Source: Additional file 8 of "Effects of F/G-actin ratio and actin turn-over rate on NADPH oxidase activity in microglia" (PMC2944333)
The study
The authors alter the actin cytoskeleton of the mouse microglia cell line Ra2 with toxins, LIM kinase-1 (LIMK1) constructs or cofilin knock-down, and compare actin state and turn-over with superoxide production.

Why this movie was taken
It is an example of fluorescence recovery after photobleaching (FRAP) in live cells at 37°C. Green is β-actin-YFP. Files 7, 8 and 9 share one caption with parts a, b and c; by file order this is probably b: cells expressing low levels of kinase-dead LIMK1 (LIMK1-DN80), with the bleached region on podosomes (actin-rich dots). This match is not certain. Single panel, confocal, 0.8 µm depth. Methods: two baseline images, then a bleach of a circular region (43 pixels, 6 µm across), then images every 5 s for 2-3 min at low laser power. No clock or scale bar is visible in the supplied frames; the file has 18 frames.

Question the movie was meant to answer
After bleaching, does the actin-YFP signal in the bleached region change, and how fast?

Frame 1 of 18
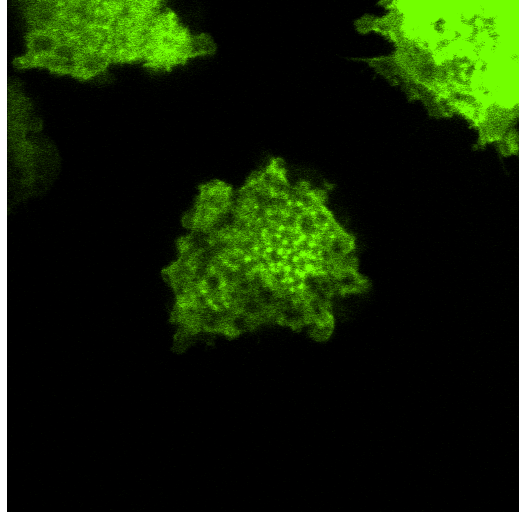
This microglial cell has gathered actin into a cluster of podosomes, small adhesive structures on the surface it sits on. β-Actin-YFP labels both monomers and filaments, so the dots packed on one side of the cell centre mark dense filament cores, while the haze between them mixes free actin with finer cortical meshwork. A smaller group of dots lies across the cell, and lobed protrusions at the margin suggest an active cortex. Round dark spots are probably vesicles or vacuoles that exclude actin. The much brighter neighbour most likely expresses more of the fusion protein.

Podosome cores of other microglia contain Arp2 (PMC3551664), part of the complex that nucleates branched filaments, so a core can persist as its subunits are replaced. What removes old filaments is less clear: cofilin severs actin, but in osteoclasts it was found in podosome belts and hardly at all in individual podosomes (PMC3457939). LIMK1 inactivates cofilin by phosphorylation. If this is the kinase-dead LIMK1 cell, cofilin may be more active and turn-over faster, though one cell cannot show that.

Bleaching will destroy YFP fluorescence without removing actin. Any return must then come from unbleached actin: diffusing monomers within seconds, then exchange into filaments, probably more slowly. No bleached disc interrupts the podosomes yet, so this frame appears to be the baseline; a single image cannot reveal their turn-over.

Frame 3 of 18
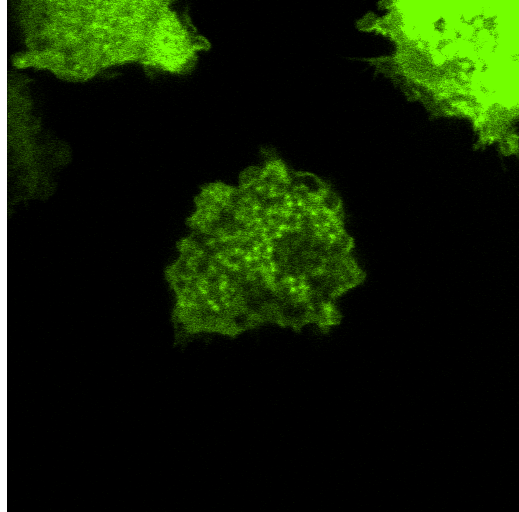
The bleach has now hit the main podosome cluster: between the second baseline image and this one, the actin-YFP dots almost vanish within a sharp disc that loses about 70% of its signal, while cores just outside it stay bright. So local a loss, with neighbours intact, means the laser destroyed the fluorophore rather than the podosomes. The dim haze left in the disc supports this, because it still carries a faint imprint of the earlier core pattern, at about a fifth of its former contrast: the darkened cores are still standing.

The rest of the haze is probably unbleached monomer that has already diffused in, plus some YFP that escaped the bleach. Haze outside the disc also weakens, by about a quarter beside it and progressively less farther away. That gradient fits bleached monomers mixing outward, or scattered bleaching light, better than a focus change, which should dim the cell more evenly.

The cell remains active. Next to the pointed protrusion, a thin actin-rich rim has emerged over these three frames around a dark space, probably a ruffle or cup. Dots outside the disc look more distinct mainly because the haze around them has dimmed; their number and contrast stay about the same, so new assembly need not be invoked.

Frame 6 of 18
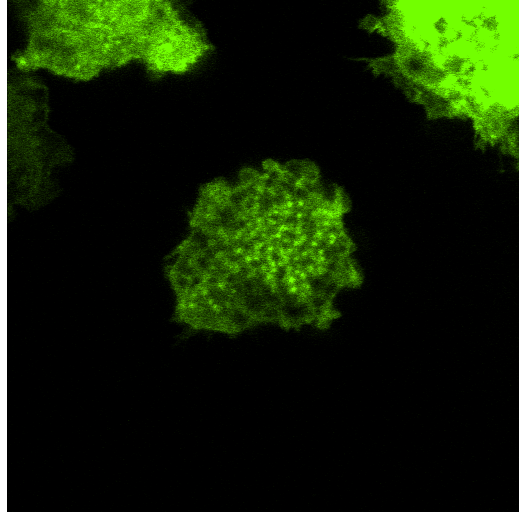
The podosomes are reloading with labelled actin very quickly. One image after the bleach, haze and faint dots have already re-entered the disc, with about a quarter of the lost signal; two images later about 60% is back, distinct cores fill the disc and its edge is gone. At the stated 5 s interval that is about 15 s, if no images were left out of the file. Diffusing monomer could restore the haze, but bright cores require unbleached actin to assemble into filaments.

The cores return where they stood before: nearly all pre-bleach cores in the disc have a core within about 0.4 µm of the old place, against about a third expected by chance. Signal also comes back at the same rate at the centre as near the rim, so neighbours sliding inward is unlikely. The same podosomes are therefore swapping bleached subunits for labelled ones while they stand, through continuous assembly and disassembly.

Podosomes on the opposite side of the cell dim slightly but keep their number, consistent with bleached monomer joining those cores, a small focus change or a little disassembly. At the margin, the dark space behind the thin rim fills and becomes a rounded lobe, while the pointed protrusion shortens, so the cortex is remodelling on the same timescale.

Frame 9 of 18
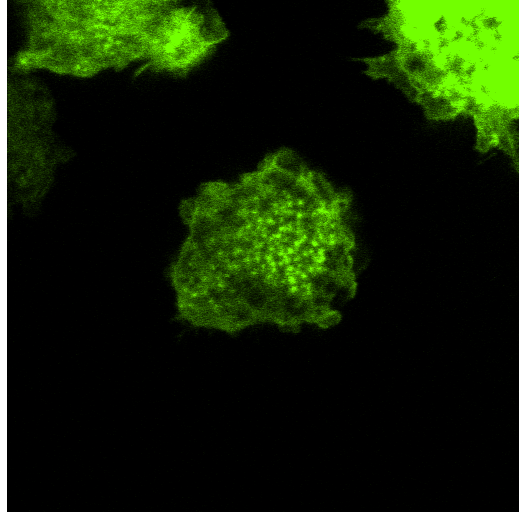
The podosomes keep loading labelled actin, but the fastest phase of recovery is over. By about 30 s after the bleach at the stated interval, the disc has regained nearly 80% of its lost signal, its cores stand out from the haze as strongly as before the bleach, and no trace of the disc edge remains. Within the disc the pattern of cores changes little over these images, so the podosomes being reloaded are largely the same standing structures. A recognisable trio of cores at the cluster's border also holds its position; it lies well outside the bleached disc, so it shows that podosomes persist but not how fast they exchange actin. The opposite group dims a little further and loses some of its brighter inner dots, while weaker ones remain nearer the margin, probably a mixture of disassembly and slight defocus.

The cortex remodels more visibly than the cluster. One margin pushes out into a peak, with bright strands bordering a dim interior, probably a ruffle or bleb acquiring an actin cortex. A nearby shoulder bulges outward, while the side beside the podosomes loses its points and opens dark spaces behind a thin rim, perhaps folding ruffles or forming vacuoles.

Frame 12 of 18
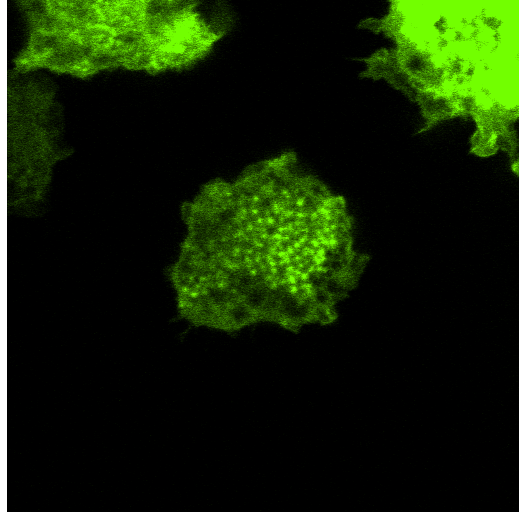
The podosome cores now look close to a steady state. The disc reaches about 85% of its lost signal some 40 s after the bleach at the stated interval and gains nothing more by this frame at about 45 s; the main cluster is bright and dense. Most cores keep their places from image to image, which supports subunit exchange within standing podosomes. An unbleached neighbour also brightens by several per cent, however, so a small focus shift toward the adhesive surface may explain part of the late gain, though unbleached parts of this same cell barely brighten.

The opposite group changes its membership rather than simply returning: a few dots near the margin brighten clearly, while inner dots that faded earlier stay weak. Those podosomes probably assemble and disassemble individually, though focus could also contribute.

The cortex keeps cycling. The dim-centred peak collapses into a narrow actin-rich tip, as a retracting bleb or folding ruffle would. Beside the podosomes, a thin actin rim swings outward, then fills into a pointed flap, probably a ruffle spreading, while the rounded lobe nearby shrinks.

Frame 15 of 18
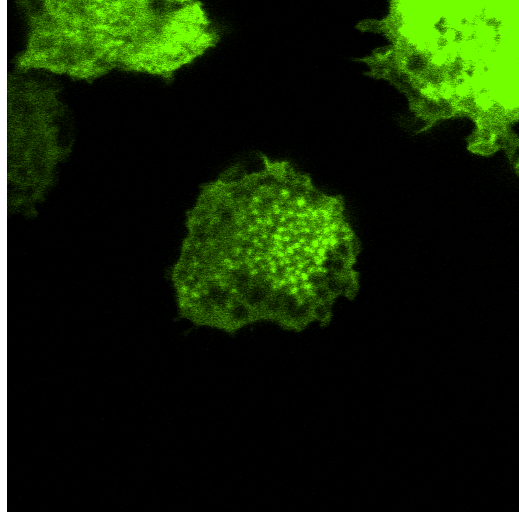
The main podosome cluster stays at its plateau: about 60 s after the bleach at the stated interval, the bleached area is no brighter than 15 s earlier. Most cores hold their places, so labelled actin is probably now entering and leaving them at similar rates. A plateau doesn't mean exchange has stopped, since swapping labelled subunits for labelled ones is invisible. Cores still vary individually: one near the cluster's outer edge, well outside the bleached disc, grows brighter and larger while staying put, suggesting local assembly rather than recovery. The opposite group changes little, keeping its few bright dots near the margin as they dim slightly.

The cortex keeps changing faster than the podosome pattern. The narrow tip shortens and broadens, then sends out a thin actin-rich spike with a faint veil between it and the neighbouring shoulder, probably a ruffle seen partly edge-on. Beside the podosomes, the pointed flap withdraws within one or two images, leaving a scalloped rim around dark spaces that could be ruffle folds or vacuoles.

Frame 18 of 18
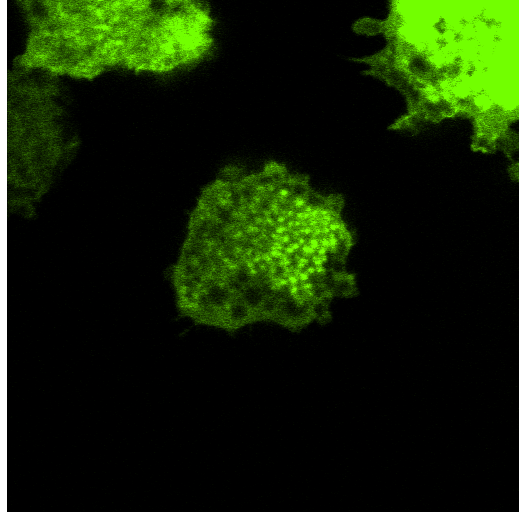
The main podosome cluster stays near its plateau to the end of the movie, about 75 s after the bleach at the stated interval. Individual cores flicker in brightness, but a bright pair at the cluster's border and most cores within it keep their places over these images. Over the whole minute the arrangement does drift: cores in the disc no longer match their pre-bleach places better than chance, and unbleached neighbours have rearranged nearly as much, so podosomes have moved or been replaced without the laser being the cause. Actin exchange is faster than that: the disc regains half of its eventual recovery in about 9 s, and once the dimming of the rest of the cell is allowed for, no clear immobile fraction remains. This fits podosomes that stand for tens of seconds while their actin is replaced several times over. An effect of LIMK1 would need groups of control cells.

The cortex does not settle. The thin spike and its veil collapse into two short, rounded lobes, and the margin beside the cluster draws inward. There, the rim around a dark space thins and a notch deepens, so this space was more likely a ruffle fold than a vacuole. In the bright neighbour, a faint veil gathers into a pointed, actin-rich flap while another protrusion rounds into a club, so such remodelling needs no bleach.

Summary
This microglial cell maintains podosomes, actin-rich adhesive dots, by continually replacing their subunits. β-Actin-YFP marks dense filament cores above a haze of free actin and finer meshwork. The bleach, between frames 2 and 3, removed about 70% of the signal from a disc of the main cluster while neighbouring cores stayed bright; a faint imprint of the old cores remained, so it removed fluorescence, not the podosomes. At the stated 5 s interval, haze and faint dots returned by about 5 s and distinct cores filled the disc by about 15 s. Signal rose further to about 40 s, then levelled off until about 75 s.

The cores returned at their pre-bleach places, which shows exchange within standing podosomes. Over the full minute the pattern was rearranged, inside and outside the disc alike. In other microglia, podosome cores contain Arp2 (PMC3551664); in osteoclasts, cofilin was found in podosome belts but hardly in individual podosomes (PMC3457939). This movie shows neither protein. Meanwhile the opposite group dimmed on balance, with a brief partial return, and the margin repeatedly formed and withdrew lobes and probable ruffles, while the cell outline became smoother and rounder.

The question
Yes, the signal recovers, and fast. The disc regains about 27% of its lost signal by frame 4, 60% by frame 6 and 78% by frame 9, then stays near 85% from frame 11. The half-time is about 9 s, under two image intervals. Allowing for the dimming of the rest of the cell, recovery is essentially complete, so no immobile fraction is evident. Saturated baseline pixels and an unknown display scale make these fractions approximate.

The absolute time is less certain. The 16 post-bleach images span about 75 s, not the stated 2-3 min. Successive images change by similar steps, so no uneven gap is evident and the movie probably ends early, but an evenly thinned series would mean slower recovery. Dendritic-cell podosomes recover with half-times of 20-40 s (PMC3609734). File 9 shows bleached membranes between two cells and so matches part c, leaving this movie as a or b. In file 7, by file order the wild-type LIMK1 cell, podosomes recover far more slowly, with a half-time of roughly 65-70 s at the same assumed interval. That is the direction expected if kinase-dead LIMK1 leaves cofilin active, but it is one cell of each, with uncertain identities and different podosome layouts.

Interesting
1. The main cluster shifts by about 1 µm toward the nearby margin and becomes brighter than baseline on that side, though not overall, while the opposite group dims. The groups may compete for actin or regulators, or the cell may be polarising. Low confidence, because focus may contribute. Test: z-stacks of unbleached cells with a volume marker, counting podosomes in both groups.

2. Cores reload at the same places within about 15 s but the pattern takes about a minute to rearrange, so podosome persistence may be set separately from filament turn-over. Moderate to high confidence that the two timescales differ; whether cores move or are replaced is open. Test: combine FRAP with an unbleached vinculin or talin marker in another colour, tracking each podosome.

3. Round dark spaces persist in the podosome-poor region from the start and look clearer in frames 15 and 18 than just after the bleach, without becoming more numerous, while ruffles come and go at the margin. They could be macropinosomes, vacuoles or gaps in the basal cortex. Low confidence. Test: add fluorescent dextran and a membrane marker; fluid-filled macropinosomes should contain dextran.

